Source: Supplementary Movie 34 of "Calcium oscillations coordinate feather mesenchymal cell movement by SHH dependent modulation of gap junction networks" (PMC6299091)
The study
The authors culture dorsal skin from chicken embryos, where feather buds keep elongating, and ask how calcium, ion channels, gap junctions and Sonic hedgehog (SHH) signalling relate to the movement of mesenchymal cells.

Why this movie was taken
It is one of three calcium movies (32-34) cited for buds at Hamburger & Hamilton stage 34 treated with 5 µM cyclopamine, which blocks SHH signalling. The skin carries a virus expressing the calcium sensor GCaMP6s (green, brighter when calcium rises) and mCherry (red, the reference for expression level). Left panel: the two fluorescence channels. Right panel: apparently the GCaMP6s/mCherry ratio in pseudocolour, blue low and red high. The view appears to be a virtual section from 3D time-lapse; anterior and posterior are not labelled. The printed clock runs from 00:00:00 to 08:36:30 (read as h:min:s). Scale bar 50 µm. Unsure: how this movie differs from 32 and 33, and whether it is a whole explant (stated scan interval 6 min) or a strip (1.5 min).

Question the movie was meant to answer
What does calcium activity in the feather bud look like over hours, in space and time, when SHH signalling is blocked?

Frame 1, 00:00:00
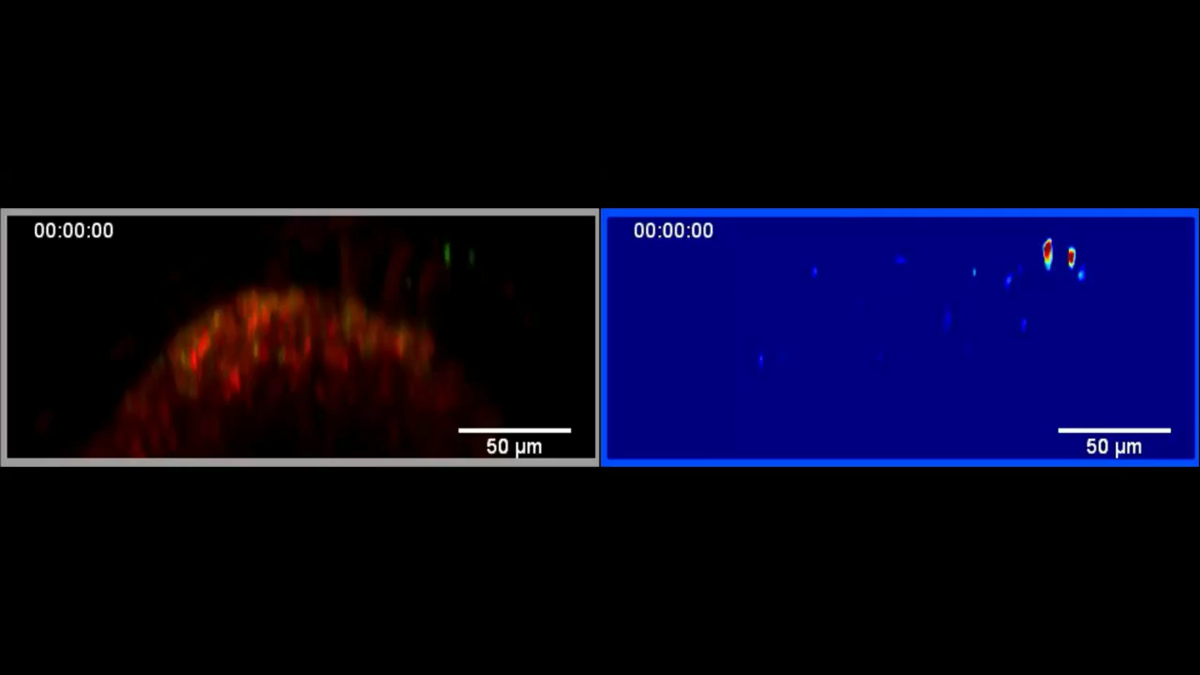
The system is an embryonic chicken feather bud: an epithelial sheet covering a core of mesenchymal cells, whose coordinated movement helps the bud lengthen. In normal buds, as known from other work, the epithelium secretes SHH, which signals to the mesenchyme beneath. Calcium entering through membrane channels or released from internal stores can raise calcium in single cells, while gap junctions can couple neighbours so that they rise together. Here cyclopamine inhibits Smoothened, the SHH transducer, so the movie asks what calcium activity remains without that input.

At the start the bud is calcium-quiet. Infected cells fill its domed outer zone, as mCherry shows, but their GCaMP6s signal is weak and patchy, and the ratio stays near its floor across almost the whole bud, with only a few faint specks. Low calcium is therefore a better reading than missing sensor, at least where mCherry is strong. The dark core is less informative, since it may reflect poor infection or light lost with depth. The only two high-ratio spots lie beyond the dome's outline where mCherry is scant, so they are probably loose or dying cells, or an unstable ratio, rather than bud mesenchyme. One time point cannot distinguish sustained silence from a pause between transients.

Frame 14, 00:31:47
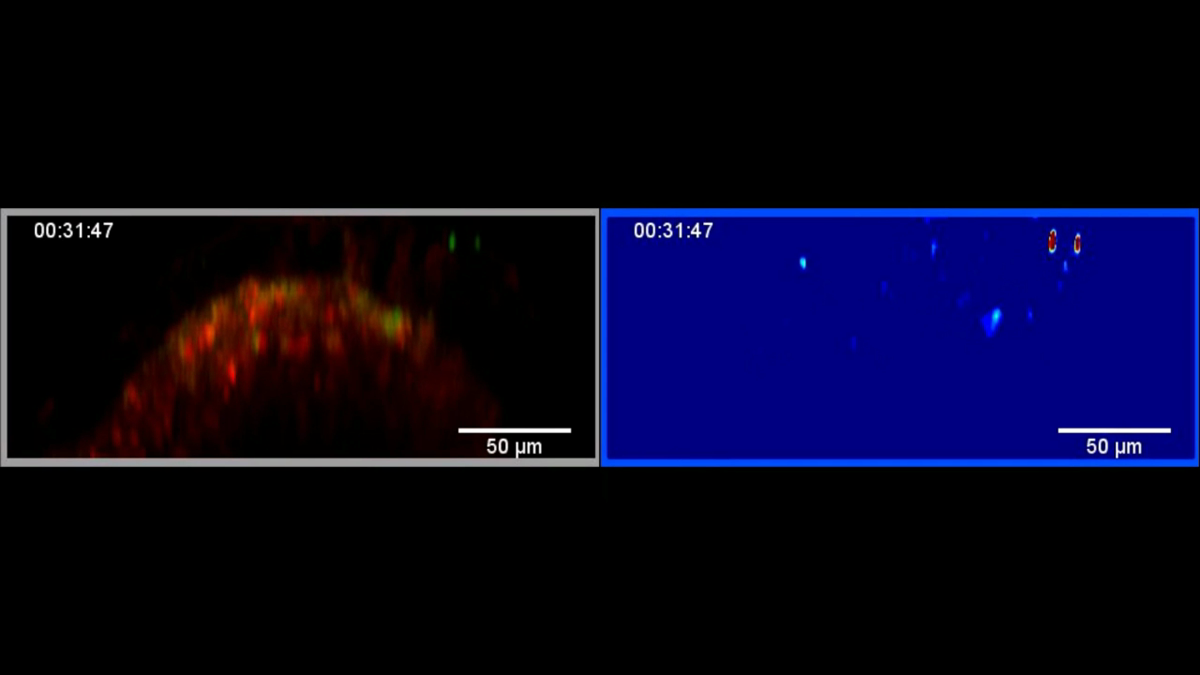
The bud is still mostly calcium-quiet, but it now shows its first clear local rise. On one shoulder of the dome, a patch about one to a few cells across brightens in GCaMP6s while mCherry is also present, and its ratio climbs above the floor. That makes a real calcium rise more likely than extra sensor. The patch was not elevated at the preceding time point about 8 minutes earlier, so calcium rose within one sampling step, probably by entry through membrane channels or release from stores.

Surrounding cells stay low, so no coordinated response is visible, although a faster wave could pass between scans. The patch lies near the surface, so it could be epithelium or superficial mesenchyme. Cells can evidently still raise calcium in cyclopamine, but sporadically here.

The two spots beyond the dome persist, while extra ones beside them flare and fade, which still fits loose cells or an unstable ratio.

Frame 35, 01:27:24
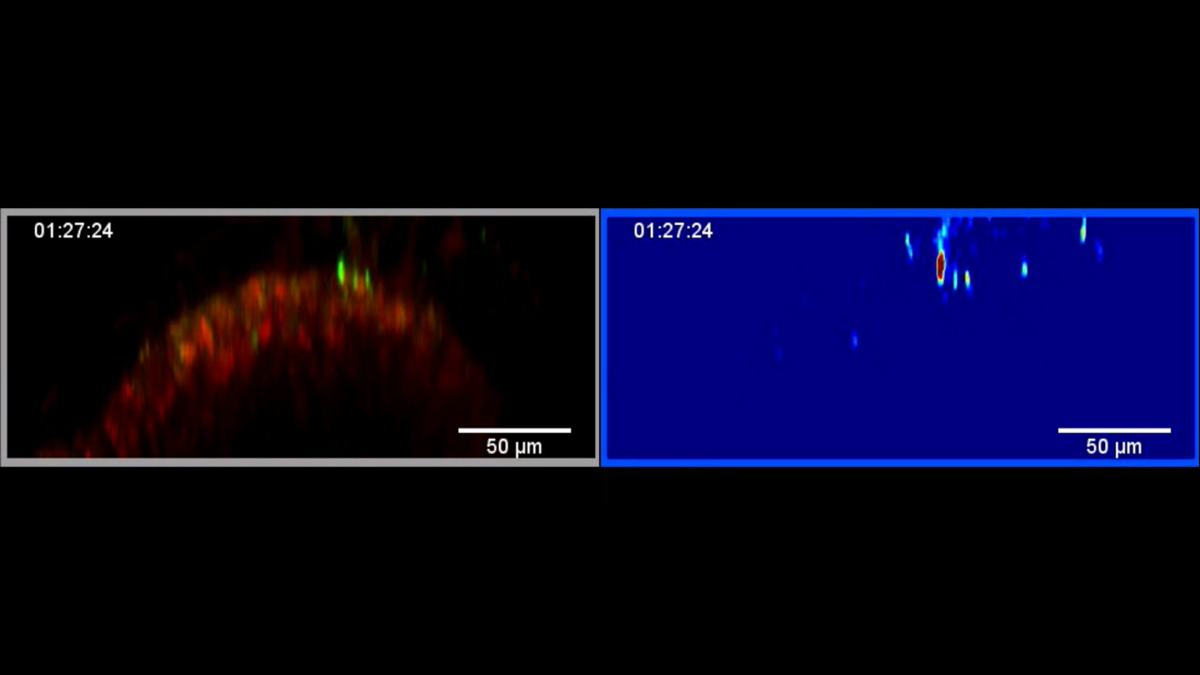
Calcium in the bud remains sporadic and local: cells rise one at a time or in small groups and then fall back, while the mesenchyme beneath stays low. The shoulder patch was back near baseline by 00:39:43, which supports a genuine transient, and a fainter rise on the opposite flank at 00:47:40 had faded eight minutes later.

The crest then becomes active. A small GCaMP6s-bright spot is present at 01:03:34 and 01:11:30, and by 01:19:27 a much brighter one, with a saturated ratio, has switched on about 8-10 µm from it. Calcium there rose within one sampling step. At 01:27:24 it is still saturated and about three neighbouring spots are bright. Gap-junction coupling or a shared local stimulus could explain the cluster, but these cells sit at the outermost surface where mCherry is weak, so stressed or shedding surface cells are equally plausible, and the ratio may exaggerate the rise.

Deeper in the dome, one cell keeps a modest GCaMP6s signal without recruiting its neighbours. Of the two spots beyond the dome, one has gone and the other has weakened, consistent with loose cells.

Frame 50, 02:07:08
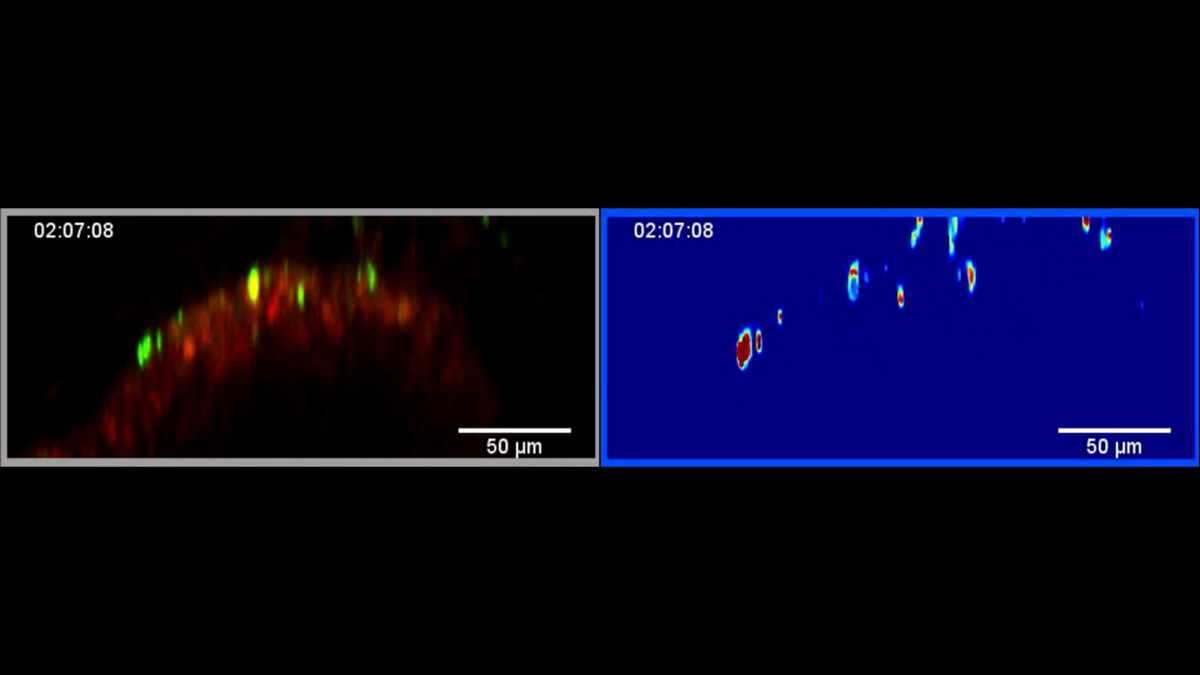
Calcium activity is now spreading to more cells of the bud's outer layer, and some rises last tens of minutes instead of one scan. The crest cluster is strongest around 01:43:18, then subsides, leaving mainly one GCaMP6s-bright cell. Nearer the shoulder, another cell brightens from 01:35:21 and stays bright through 02:07:08. Its mCherry rises too and its ratio climbs only moderately, so calcium elevation may be combined with the cell rounding up or moving into the section.

On the lower flank, a faint focus at 01:51:14 reaches a saturated ratio by 01:59:11. By 02:07:08 an adjacent spot and a smaller one toward the crest are also high. That order could reflect coupling through gap junctions or a released signal, but independent firing or surface-cell stress also fits, especially with little mCherry there. A slightly deeper cell near the crest also rises, while mCherry-positive cells below remain low: asynchronous foci, not a bud-wide response.

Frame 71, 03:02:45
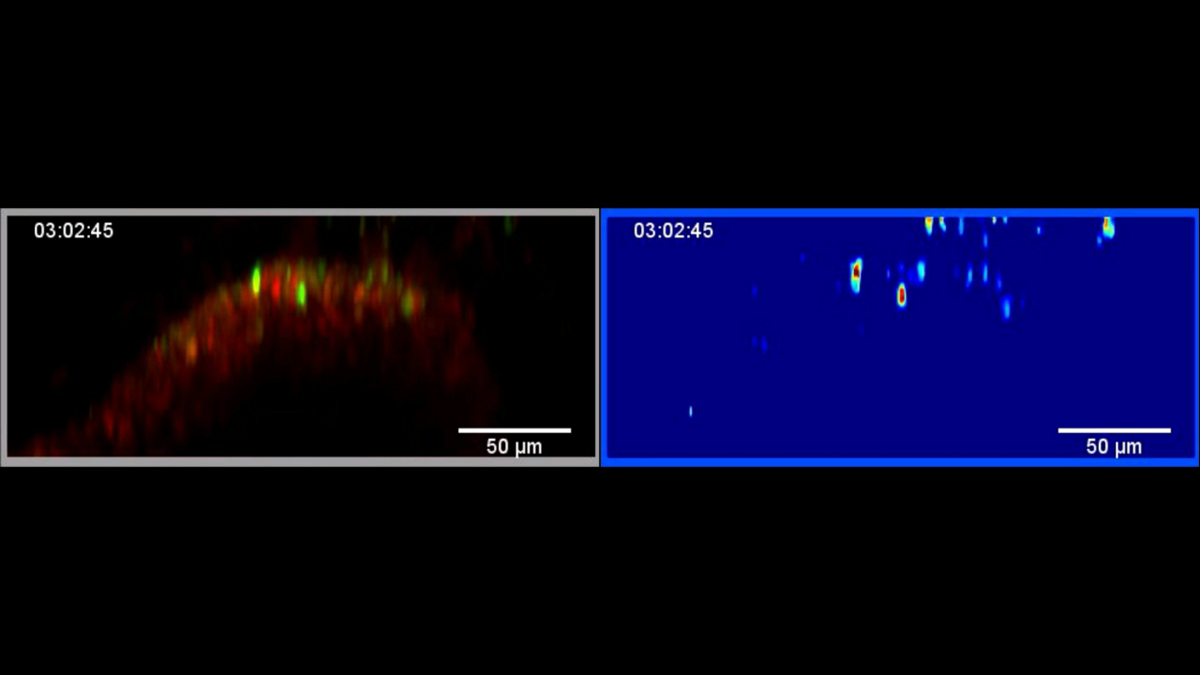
Calcium activity in the bud's outer layer is turning over: some foci die away while another cell rises again. On the lower flank, the cluster shrinks stepwise. The small crestward spot is lost by 02:23:01 and the companion by about 02:30:58. The brightest cell stays saturated through 02:38:55, then dims by 02:46:52, just as the companion's site, only a few micrometres away, brightens again; both leave only faint traces at 03:02:45. This alternation could reflect coupling, but independent firing fits as well. GCaMP6s follows falling calcium within seconds, so decline over tens of minutes is not sensor lag. Pumps may be slowly restoring baseline as influx wanes, or stressed cells may be shedding or leaving the section.

The slightly deeper crest cell falls by 02:15:05, stays low through 02:46:52, then is high again at 03:02:45 in the same place. If it is the same cell, it can recover and respond again, which argues against a dying cell.

The long-lived shoulder cell remains elevated; its mCherry weakens late while its ratio climbs, making sustained calcium more convincing. Its mCherry-rich neighbour stays low, so no spread between them is seen. A separate superficial crest focus reaches a high ratio at 02:38:55 and then weakens. Other foci on the crest and opposite shoulder are faint and changing, without bud-wide synchrony.

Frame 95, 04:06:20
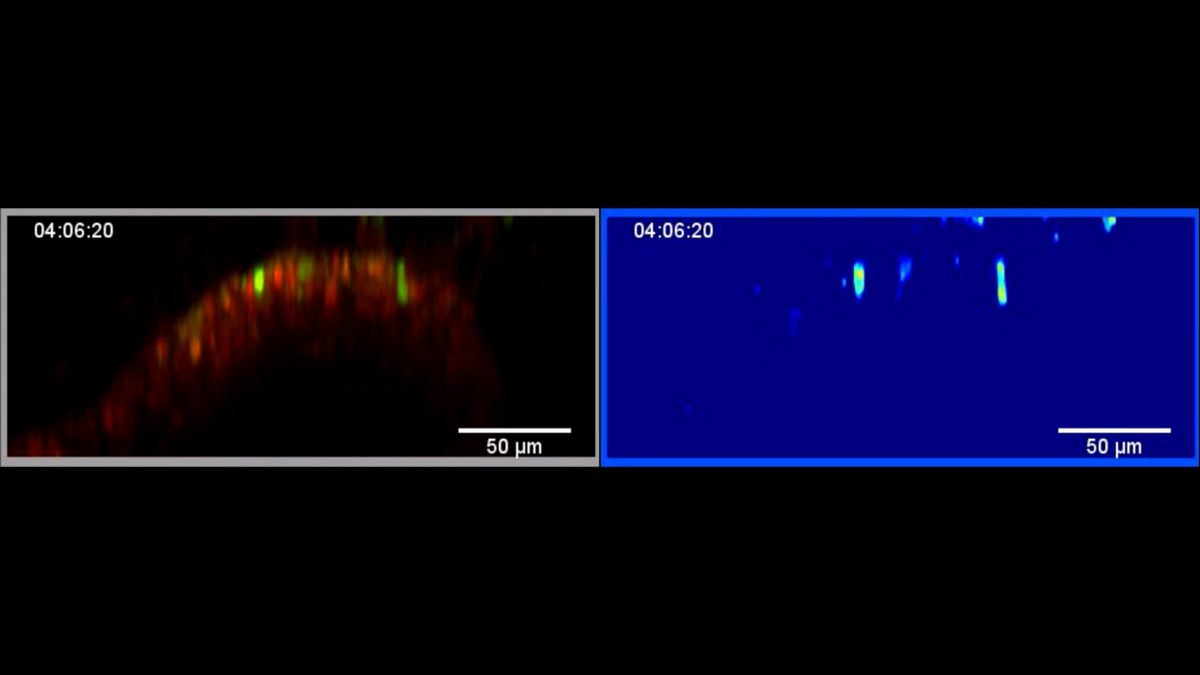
Calcium activity in the bud's outer layer stays confined to a few cells, with a possible handover at the crest. The deeper crest cell is still high at 03:10:42, when GCaMP6s brightens about 12 µm above it. By 03:18:39 the deeper cell has dropped, while the upper focus keeps strengthening to a saturated ratio at 03:26:36, then fades to a faint trace by 03:50:26. Gap-junction coupling could explain the overlap, but so could independent firing or movement through the section.

On the opposite shoulder, two weak foci about 15 µm apart last through 03:50:26. By 03:58:23 one signal about 20 µm tall spans most of the depth between them, and it is still present at 04:06:20 with a moderate ratio. One tall epithelial cell or stacked neighbours rising together would both fit, although axial blur may stretch it.

The long-lived shoulder cell remains elevated but its ratio eases from saturation, perhaps as influx wanes. Its mCherry-rich neighbour never rises, and the deeper tissue stays low, so the detectable response remains patchy and superficial.

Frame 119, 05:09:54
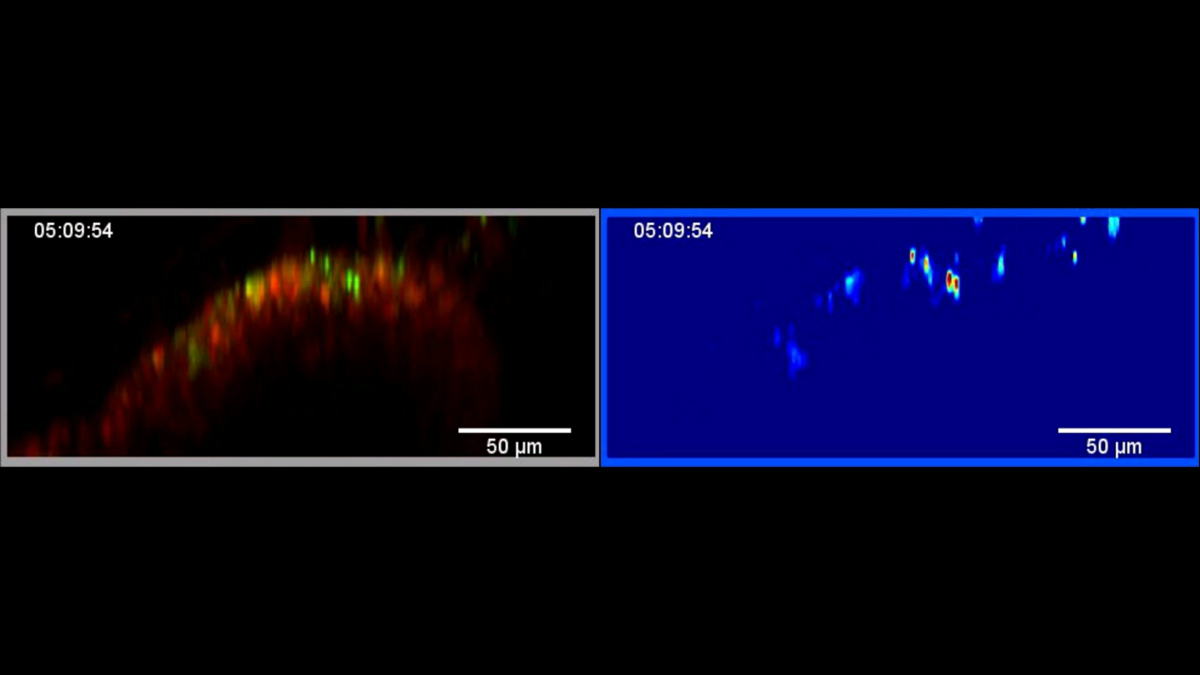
Calcium activity in the bud has become more frequent and widespread, though still asynchronous. By 04:22:13, two well-separated flank cells and one at the crest are bright in GCaMP6s with high ratios. A shared stimulus could explain this clustering in time, but cells between them stay low, which argues against simple cell-to-cell spread. The upper flank cell has fallen by 04:30:10, whereas the lower site stays saturated for that scan and is only weakly elevated by 04:38:07. Within about 10 µm of it a larger patch, perhaps two cells, flares at 04:54:00 and is faint again by 05:09:54, so the same group may be firing again.

A cell roughly 25 µm beneath the long-lived shoulder cell is high at 04:38:07, weak at 04:46:03 and slightly recovered at 04:54:00, then lost. Activity is therefore not exclusively superficial, although basal epithelium and mesenchyme cannot be told apart here.

At the crest, one focus saturated at 04:46:03 becomes two by 04:54:00, and a nearby weaker focus becomes a saturated pair by 05:09:54, consistent with local coupling or independent firing. The long-lived shoulder cell fades almost to baseline by 05:01:57, so its hours-long elevation is probably ending. The diffuse signal at 05:09:54 is centred about 5 µm further down the flank, perhaps in an adjoining cell.

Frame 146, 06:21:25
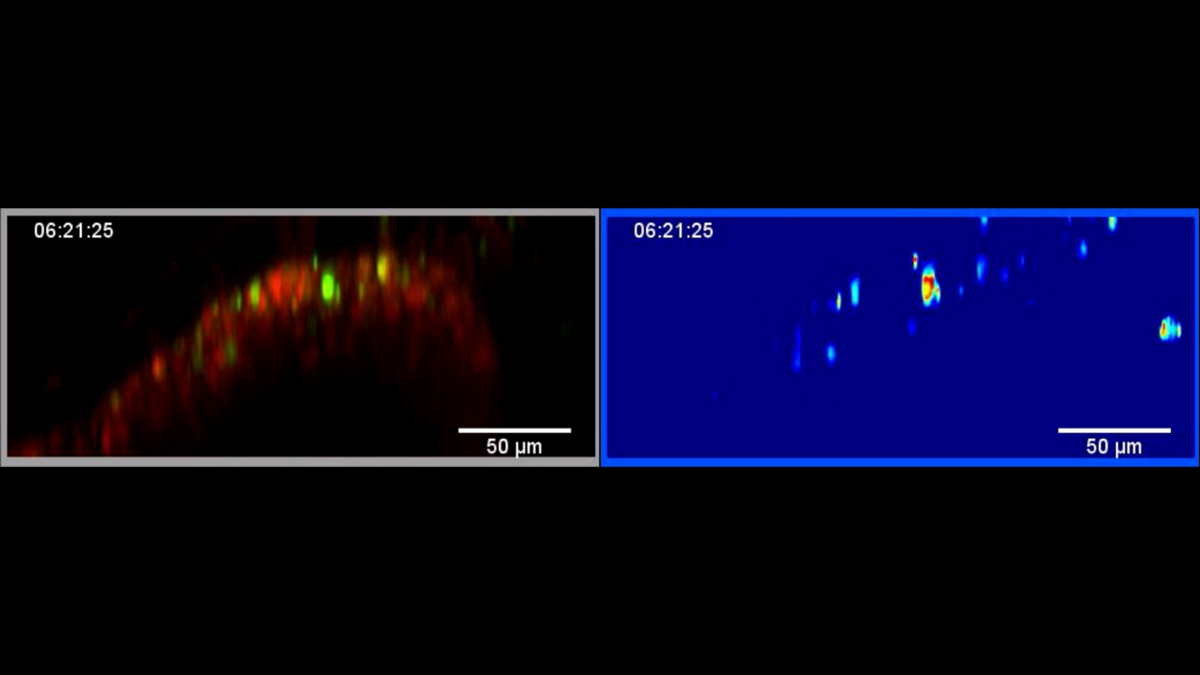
Calcium activity in the bud reaches its widest spread, with about ten separate foci at 05:17:51, then shifts from brief flashes toward a few cells that stay elevated. The crest pair eases from saturation by 05:17:51 but remains moderately high for another two scans before weakening. A cell beside it first shows a high ratio at 05:25:47, dips at 05:33:44, then is near saturation by 05:41:41 and remains high for at least 40 minutes, dipping around 05:57:34 before climbing again. This fits continuing influx or repeated store release better than one transient, though stress cannot be excluded. Its neighbours show no spreading rise.

On the shoulder, a compact signal brightens by 05:17:51 about 5 µm down the flank from where the long-lived cell faded, and persists at a moderate ratio. An adjoining cell taking over is the likelier reading, because the mCherry-rich neighbour has hardly moved, but a shift of the original cell remains possible. Several flank cells rise at that time too; most weaken, but a deeper one is strongest at 05:25:47 and stays moderately high before dimming.

On the crest's far side, a GCaMP6s-bright cell is also mCherry-rich and has a low ratio, so expression or position explains much of its brightness. A signal beyond the dome flashes at 05:49:38 and returns at 06:21:25; it is probably a loose cell or an unstable ratio.

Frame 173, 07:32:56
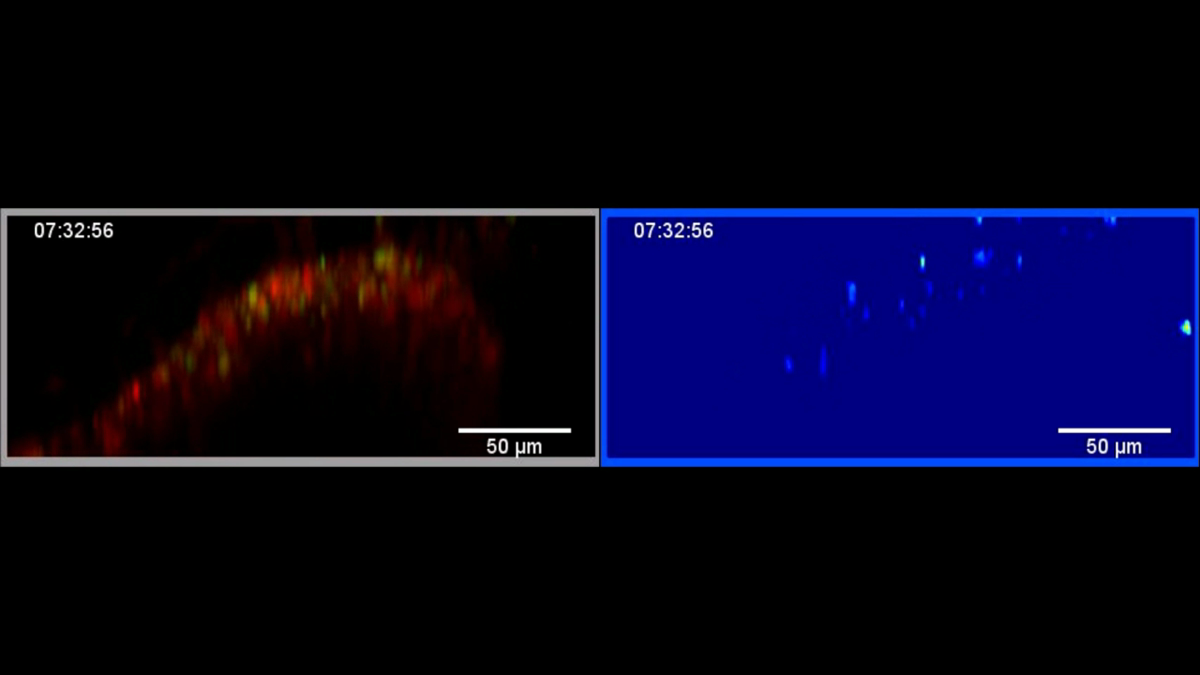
The bud returns to a calcium-quieter state as its strongest focus ends, so the shift toward sustained activity I described did not last. The crest cell is still saturated at 06:29:22, but one scan later, at 06:37:18, its GCaMP6s has fallen more than threefold, and only a faint trace remains at 06:45:15. Pumps could restore calcium within that time once influx or store release stops. The weaker mCherry at the site falls too, though less, so stress followed by sensor loss, extrusion or movement out of the section is also possible. Surrounding mCherry persists, so general fading or lost focus is unlikely.

A deeper cell beneath the crest brightens by 06:29:22, remains modestly elevated through 06:53:12 and is low by 07:01:09. The active shoulder cell gains a bright neighbour by 06:37:18, perhaps through coupling, but both then weaken. At the far crest, mCherry and GCaMP6s dim together by 07:09:05, supporting movement or altered position more than a calcium fall. Only scattered, low-to-moderate ratios remain, without bud-wide coordination.

